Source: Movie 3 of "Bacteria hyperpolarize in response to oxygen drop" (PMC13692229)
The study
The authors change the oxygen supplied to aerobic bacteria, mainly Bacillus subtilis, while imaging them with fluorescent membrane potential dyes, and ask how membrane potential behaves and what influences it.

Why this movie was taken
It extends the work from thin cell layers to a whole biofilm colony, where cells at different positions have different access to nutrients. A B. subtilis biofilm (NCIB3610 background, constitutively expressing mScarlet) was grown on MSgg agarose with the dye thioflavin T (ThT) at 30°C and imaged from 18 h of growth with a 4X objective. The gas alternates between 5% oxygen and air (21%) every 2 h, starting at 5%; a magenta label at top right reads 5% O2 in the first frame. Cyan shows ThT fluorescence divided by mScarlet fluorescence; ThT moves into or out of cells according to membrane potential, and brighter means more hyperpolarized (inside more negative). Single panel, 13 frames, clock in h:mm from 0:00 to 6:00 (about 30 min per frame if evenly spaced). Scale bar 500 µm.

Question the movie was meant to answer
Does the normalized ThT signal change when the oxygen supply changes, and does it differ between parts of the colony?

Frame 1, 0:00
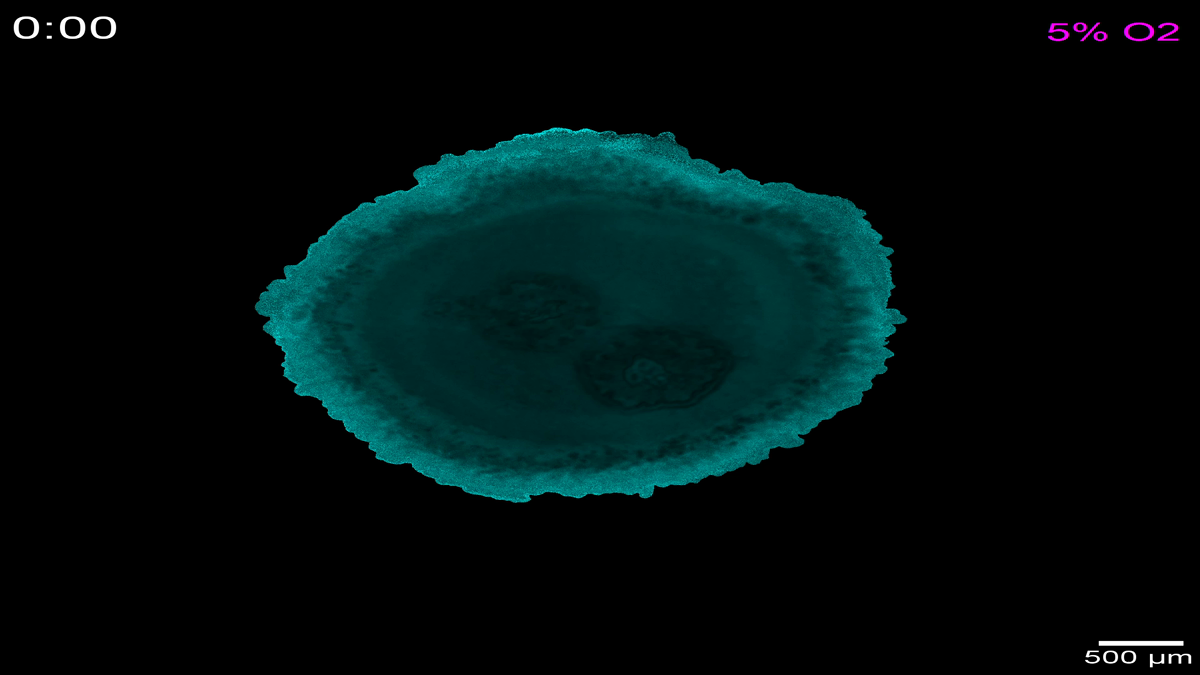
The system is a colony of *B. subtilis* held together by secreted matrix, fed from the agarose below and supplied with oxygen from the gas above. Respiring cells pass electrons from nutrients to oxygen and pump protons outward, which helps keep the cell interior negative; ion fluxes, notably potassium, also set this voltage. ThT is positively charged, so more negative cells accumulate more of it, and dividing by mScarlet partly corrects for differences in cell mass. Switching between 5% and 21% oxygen tests whether oxygen supply shifts this voltage, and whether well-fed and poorly fed cells respond alike.

At 5% oxygen the colony is already divided into zones. Cells in a lobed outer band, a few hundred micrometres wide, carry the highest normalized ThT, consistent with stronger polarization. A mottled, darker belt lies just inside it, and the broad interior is low, lowest around two textured patches that are probably older or wrinkled growth. Edge cells reach fresh medium first, so they are probably the most metabolically active, while interior cells are likely short of nutrients and perhaps oxygen. Uneven dye penetration, thickness or mScarlet content could also contribute to this gradient. One frame cannot show whether low oxygen raised or lowered the signal anywhere.

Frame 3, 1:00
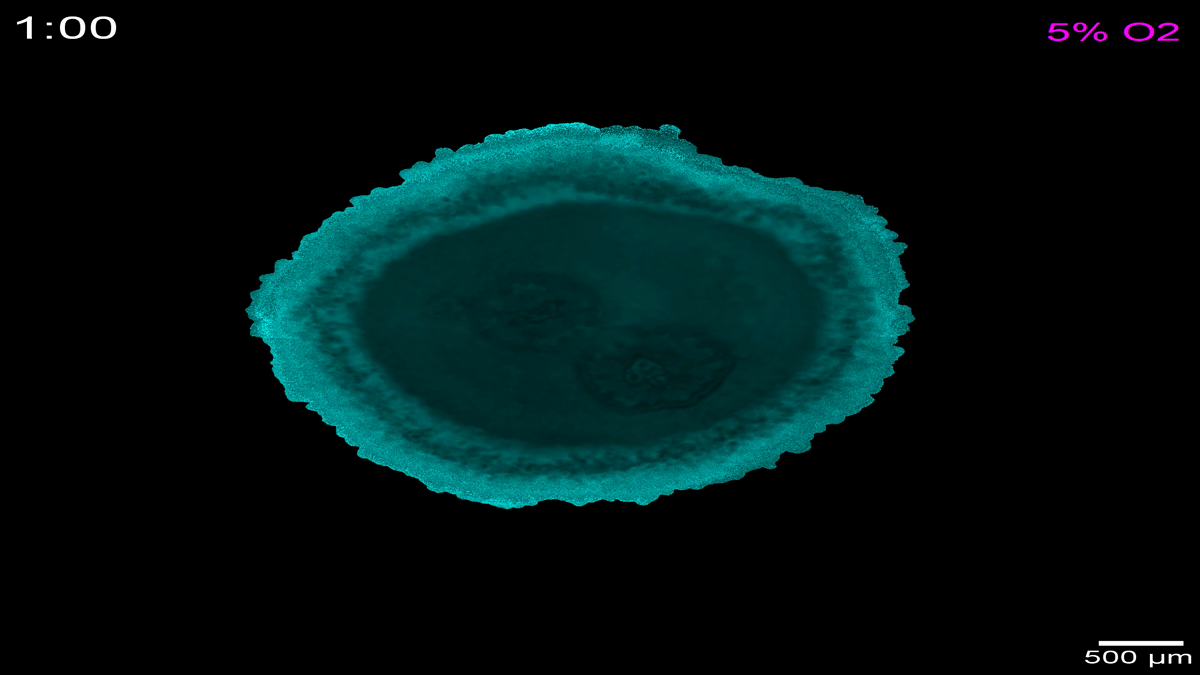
The peripheral cells appear to be becoming more polarized while the gas stays at 5% oxygen. Normalized ThT rises steadily through the hour, by nearly a fifth in the outer band, and a second ring of cells just inside the mottled belt gains about as much or more, now meeting the dim interior at a sharp boundary. The interior rises too, by roughly a tenth, so its cells respond in the same direction but more weakly. That boundary may mark where nutrients become too scarce to support a strong response. The edge also advances by about 70 µm, so its cells are still growing.

If the colony came from air, this rise runs against the simple expectation that less oxygen means less proton pumping and a weaker voltage. Altered ion flux, such as potassium efflux, could outweigh that loss. Other explanations are slow dye loading, spontaneous electrical oscillations known from other *B. subtilis* biofilms (modelled as potassium release by starved cells, PMC12694845), or a falling mScarlet denominator, because its maturation needs oxygen and growth dilutes it. The switch to air will help test these.

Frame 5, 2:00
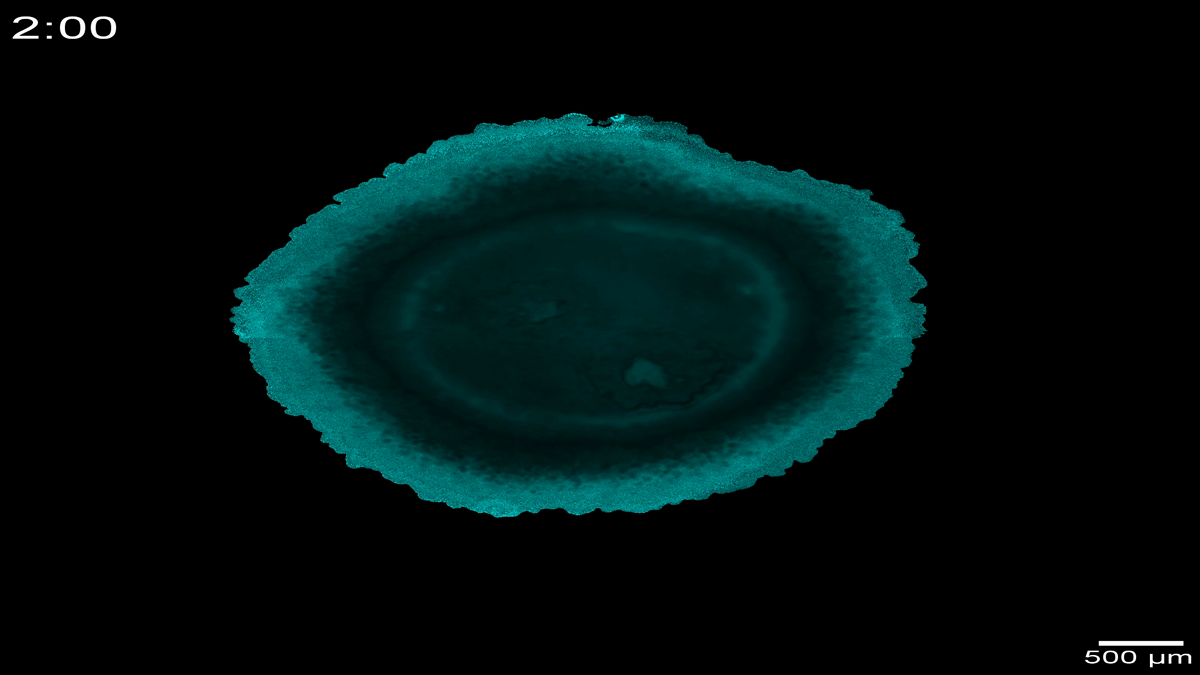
The colony's response reverses as the 5% O2 label disappears, marking the scheduled return to air. At 1:30 peripheral cells were still gaining normalized ThT, but by 2:00 they have lost some, which fits depolarization. The loss is strongly position-dependent. Cells in the inner bright ring fall almost to black, joining the mottled belt and outermost interior in a broad dark zone, while the growing edge dims only modestly. Edge cells, with better access to nutrients, may hold their voltage better. Further in, a faint ring and the cores of the old patches now stand out against a dimmer interior.

The reversal argues against slow dye loading alone, and supports hyperpolarization in low oxygen, perhaps through altered ion flux that air undoes. Oxygen-dependent mScarlet maturation could also lower the ratio, but probably not this far within half an hour. A spontaneous oscillation remains possible until the next switch.

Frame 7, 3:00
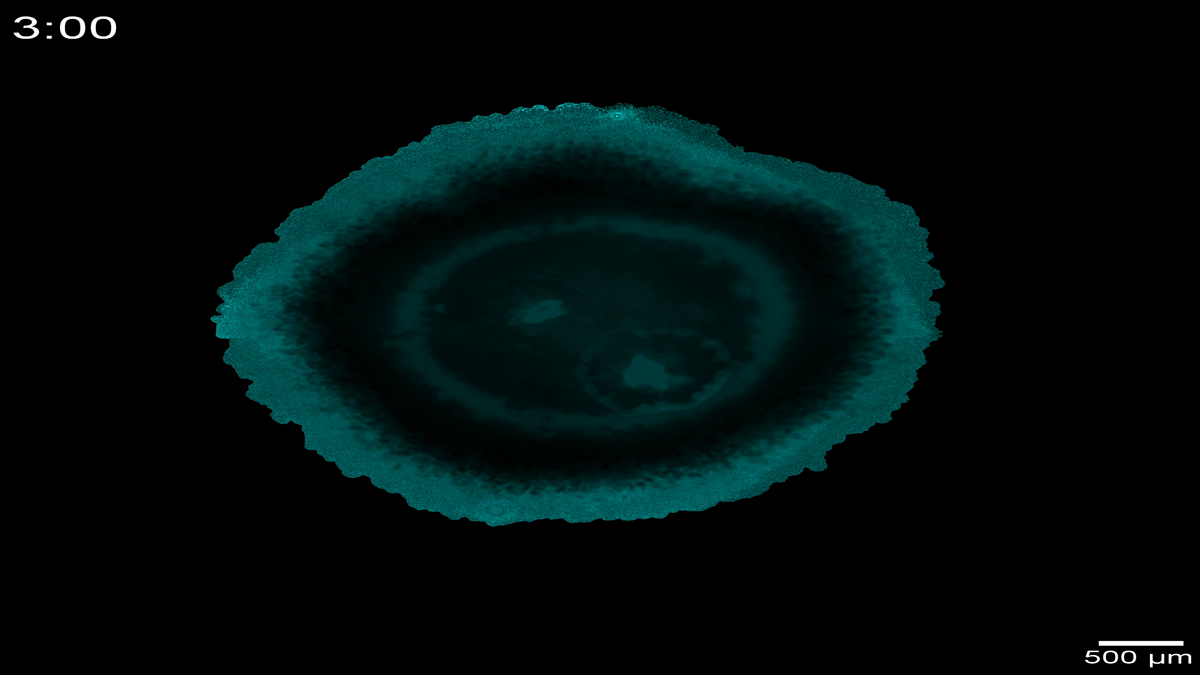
Air continues to depolarize most of the colony, going by its falling normalized ThT, but by very different amounts depending on position. Cells in the outer band lose about another quarter, nearly all of it in the first half hour, so the edge's earlier resilience was partly a slower response. The dark zone behind them loses about two-thirds of what remained and reaches near black, yet the edge still advances by about 100 µm, so a weaker signal has not stopped growth.

Deeper in, cells in the faint ring dim only slightly and then steady, while the cells just inside it lose nearly half their signal. The ring therefore stands out because it holds its signal, not because air polarizes it further. Its fixed position suggests local structure, perhaps the original inoculum border. Older cells there may be less responsive, or may include spores, whose coat can bind ThT independently of voltage (PMC10653816).

The two patch cores do brighten, and a thin circle appears around one patch. By 3:00, however, one core sits at a single textureless value, as expected where both fluorescence channels have probably reached the detector limit, so this rise is poor evidence for hyperpolarization.

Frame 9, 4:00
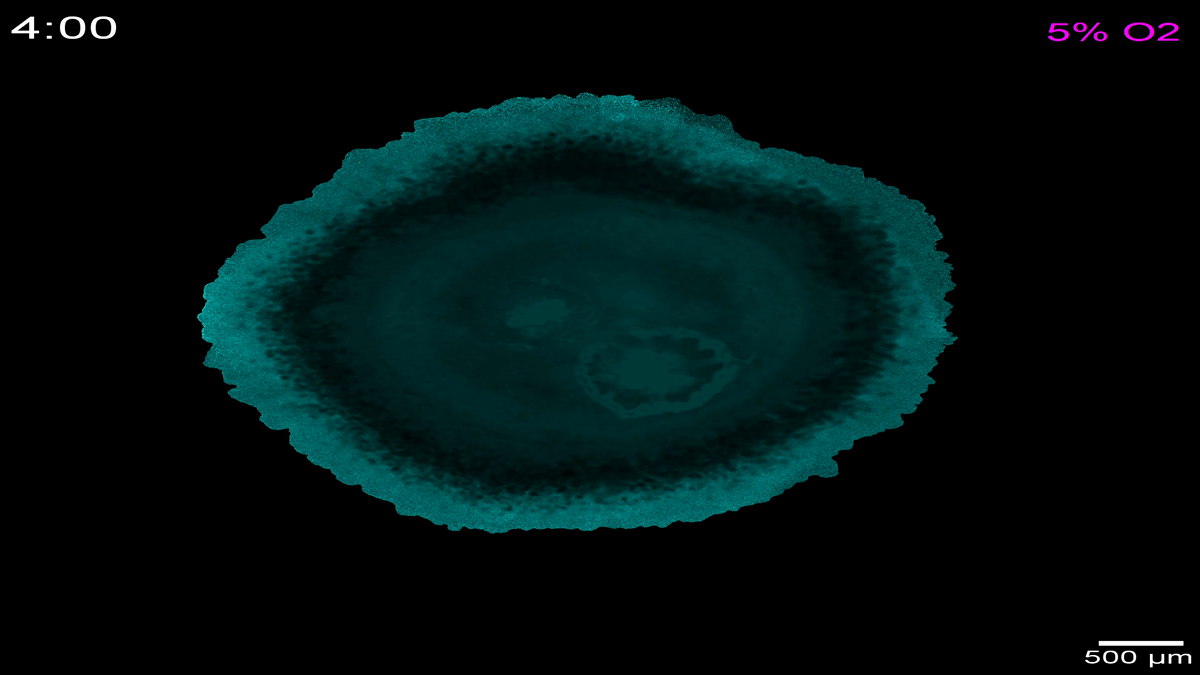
The colony's cells repolarize as the gas returns to 5% oxygen, reversing part of the loss seen in air. By 4:00, when the label reappears, normalized ThT has roughly doubled across the central cells compared with 3:00, while the outer band has gained only about 15%. The near-black zone shrinks to a mottled belt behind the edge. Most of this happens in the last half hour: the outer band and near-black zone were still flat at 3:30. Interior cells therefore respond faster than edge cells. Because frames are 30 minutes apart, the gas probably changed shortly before the frame that first carries the label. A second rise paired with low oxygen makes a chance oscillation less likely. It fits an oxygen-linked change in ion balance, although the mechanism remains unseen.

A smaller recovery came first. At 3:30, still labelled air, the inner ring had broadened and central cells had regained a little signal, so these cells were probably adapting slowly or exchanging dye with neighbours. The patch cores and the circle around one patch also spread, but their textureless signal probably reflects detector saturation. The ring and cores now stand out less mainly because surrounding cells have caught up. This interior rise weakens my suggestion that the sharp boundary at 1:00 marked a fixed nutrient limit. The edge keeps growing outward.

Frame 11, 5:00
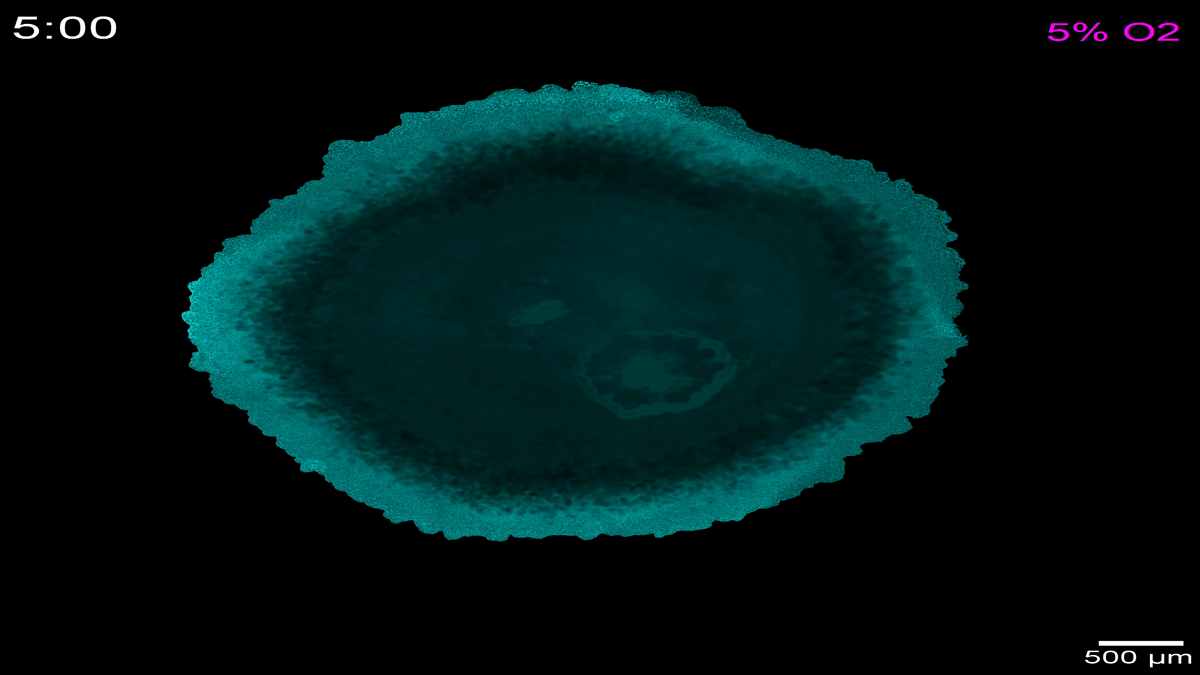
Under sustained 5% oxygen, the peripheral cells keep hyperpolarizing, with normalized ThT in the outer band rising through both half hours, by about a sixth in all. This gradual climb strengthens the case for a low-oxygen response at the edge, where cells had only begun to recover at 4:00. The edge is also still growing outward, so slower mScarlet maturation and its dilution by growth could inflate the rise.

Cells further in behave differently. Those in the dark belt recover by about half, while most central cells hold steady after their quick rise. The faint inner ring fades slightly and the patch cores shrink, leaving the interior nearly uniform. The ring changes so little that it looks weakly responsive to oxygen, and the cores remain at what is probably the detector limit, so neither shows a clear voltage change of its own. The sharply bounded second ring seen at 1:00 has not re-formed, so the colony is not simply repeating its first response, perhaps because growth has shifted its nutrient gradients.

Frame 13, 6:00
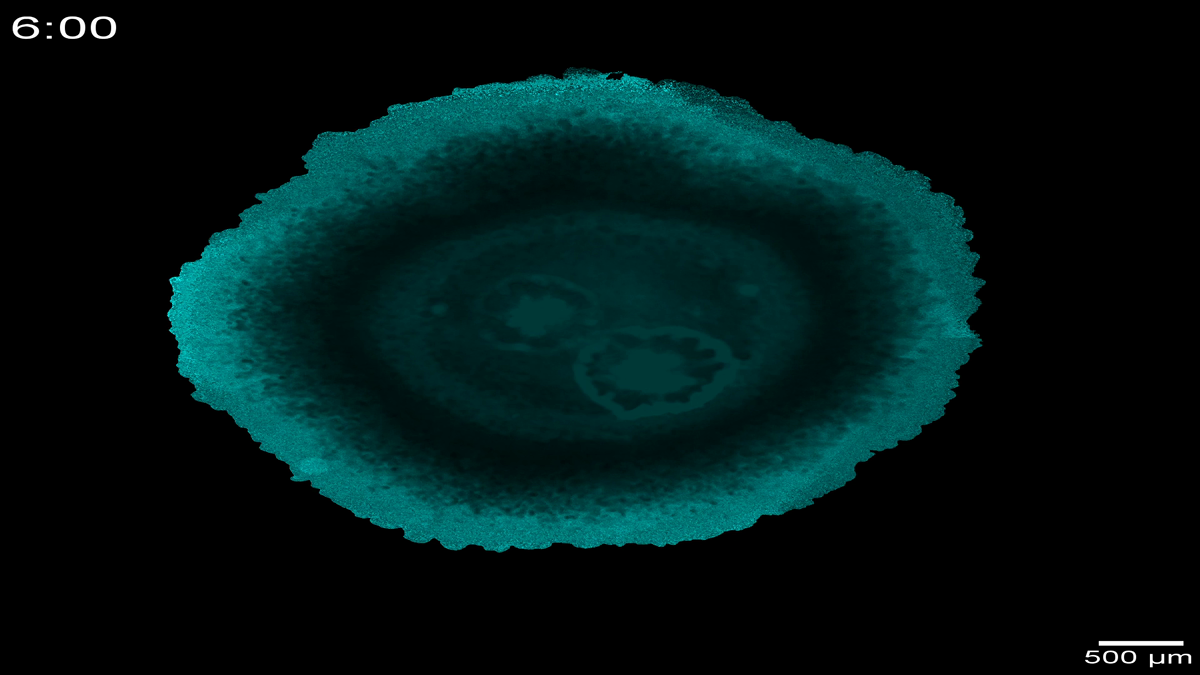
The return to air reverses the colony's electrical pattern for a second time. Peripheral cells were still gaining normalized ThT at 5:30 under 5% oxygen, but by 6:00, with the label gone, the outer band has dimmed by about a tenth. The outermost interior cells, just behind the mottled belt, lose about half of theirs and form a broad dark ring, consistent with strong depolarization. This is milder than the first switch to air, when cells at the same distance from the centre lost about two-thirds. The response is already well developed as the label vanishes, so its true onset is uncertain.

Central cells lose little, and the inner ring holds its signal, so it stands out again against dimmer neighbours. Both patch cores enlarge and a circle now surrounds the second patch too. These areas share one textureless value, probably the detector limit, so they cannot show that air hyperpolarizes the cells there. The edge keeps advancing by about 100 µm over the hour, so depolarization does not visibly stop growth.

Two reversals make a slow drift or chance oscillation unlikely. Normalized ThT therefore tracks oxygen supply in a position-dependent way; altered ion flux remains a plausible but untested cause, with nutrient access perhaps setting each zone's response.

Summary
This *B. subtilis* colony is fed from its medium and supplied with oxygen from the gas. Respiration pumps protons outward, and together with potassium and other ion fluxes this sets membrane potential, which ThT reports. At 0:00 in 5% oxygen, peripheral cells carry the highest normalized ThT. They gain about a quarter by 1:30, consistent with hyperpolarization, and a second ring inside them gains at least as much. By 2:00, in air, the cells behind the edge have darkened sharply. By 3:00 they are near black and the edge has lost nearly half its 1:30 signal, while an inner ring keeps most of its signal. The centre recovers slightly by 3:30, then the whole interior rises sharply by 4:00, as the label returns. The periphery brightens more slowly, through 5:30 in 5% oxygen, and by 6:00, in air, a dark ring has re-formed and the edge has dimmed modestly. The colony expands throughout. Low oxygen may alter ion balance enough to outweigh reduced proton pumping, but no frame shows the mechanism.

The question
Largely answered. Normalized ThT does change across the oxygen schedule: it rises in 5% oxygen (0:00 to 1:30, 4:00 to 5:30 at the periphery) and falls in air (2:00 to 3:00, 6:00). Three label changes in this movie coincide with a reversal in most cells. In the study's thin-layer movie, individual rods also gain more than threefold ThT in 1% oxygen and lose it in air, so colony thickness alone cannot explain the effect. Position clearly matters. The zone behind the edge changes most, falling about 90% between 1:30 and 3:00, edge cells change less and more slowly, and the inner ring hardly responds. No part of the centre convincingly rises in air, because the patch cores and rims that seem to do so probably saturate the detector. Oxygen as the cause is well supported but not proven: this is one colony, the second air period has one frame, a small central recovery at 3:30 precedes the label, and no constant-oxygen control is shown. Nutrient access was not measured, and changes in mScarlet or dye exchange could contribute to the ratio.

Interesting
1. The dark zone lies further out in the second air period than the first: its darkest part moves about 180 µm outward between 2:00 and 6:00, while the edge moves about 380 µm and the bright outer band widens. The inner ring stays about 1.1 mm from the centre. Distance from the edge, perhaps through nutrient supply, may therefore set only part of the zone's response, while the ring probably reflects older local structure. I am fairly confident of the movement, less of the cause. Test: vary the carbon or nitrogen source and map nutrients or reporters.

2. The inner ring barely changes while its neighbours swing severalfold. Its cells may be old and electrically unresponsive, or partly sporulated: sporulation spreads from the centre of other *B. subtilis* colonies (PMC12919038), and ThT can bind spore coat independently of voltage (PMC10653816). Confidence in the cause is low. Test: spore reporters, sporulation and matrix mutants, and separate unsaturated ThT and mScarlet images, which would also make the two patches readable.

3. The colony radius grows about 70–90 µm per hour early in low oxygen and about 100 µm per hour in air, slows to about 75–85 around the return to 5% oxygen, then recovers to 100 while still at 5%. Edge growth therefore seems only mildly oxygen-sensitive and is not halted in either voltage state. A companion movie that appears to show frame-to-frame change in the same colony has interior activity falling to about a tenth between 2:30 in air and 4:30 in 5% oxygen, so interior growth may be more oxygen-dependent. I am moderately sure of the edge rates, and less sure what the companion movie measures. Test: longer oxygen steps with frequent imaging and growth reporters.

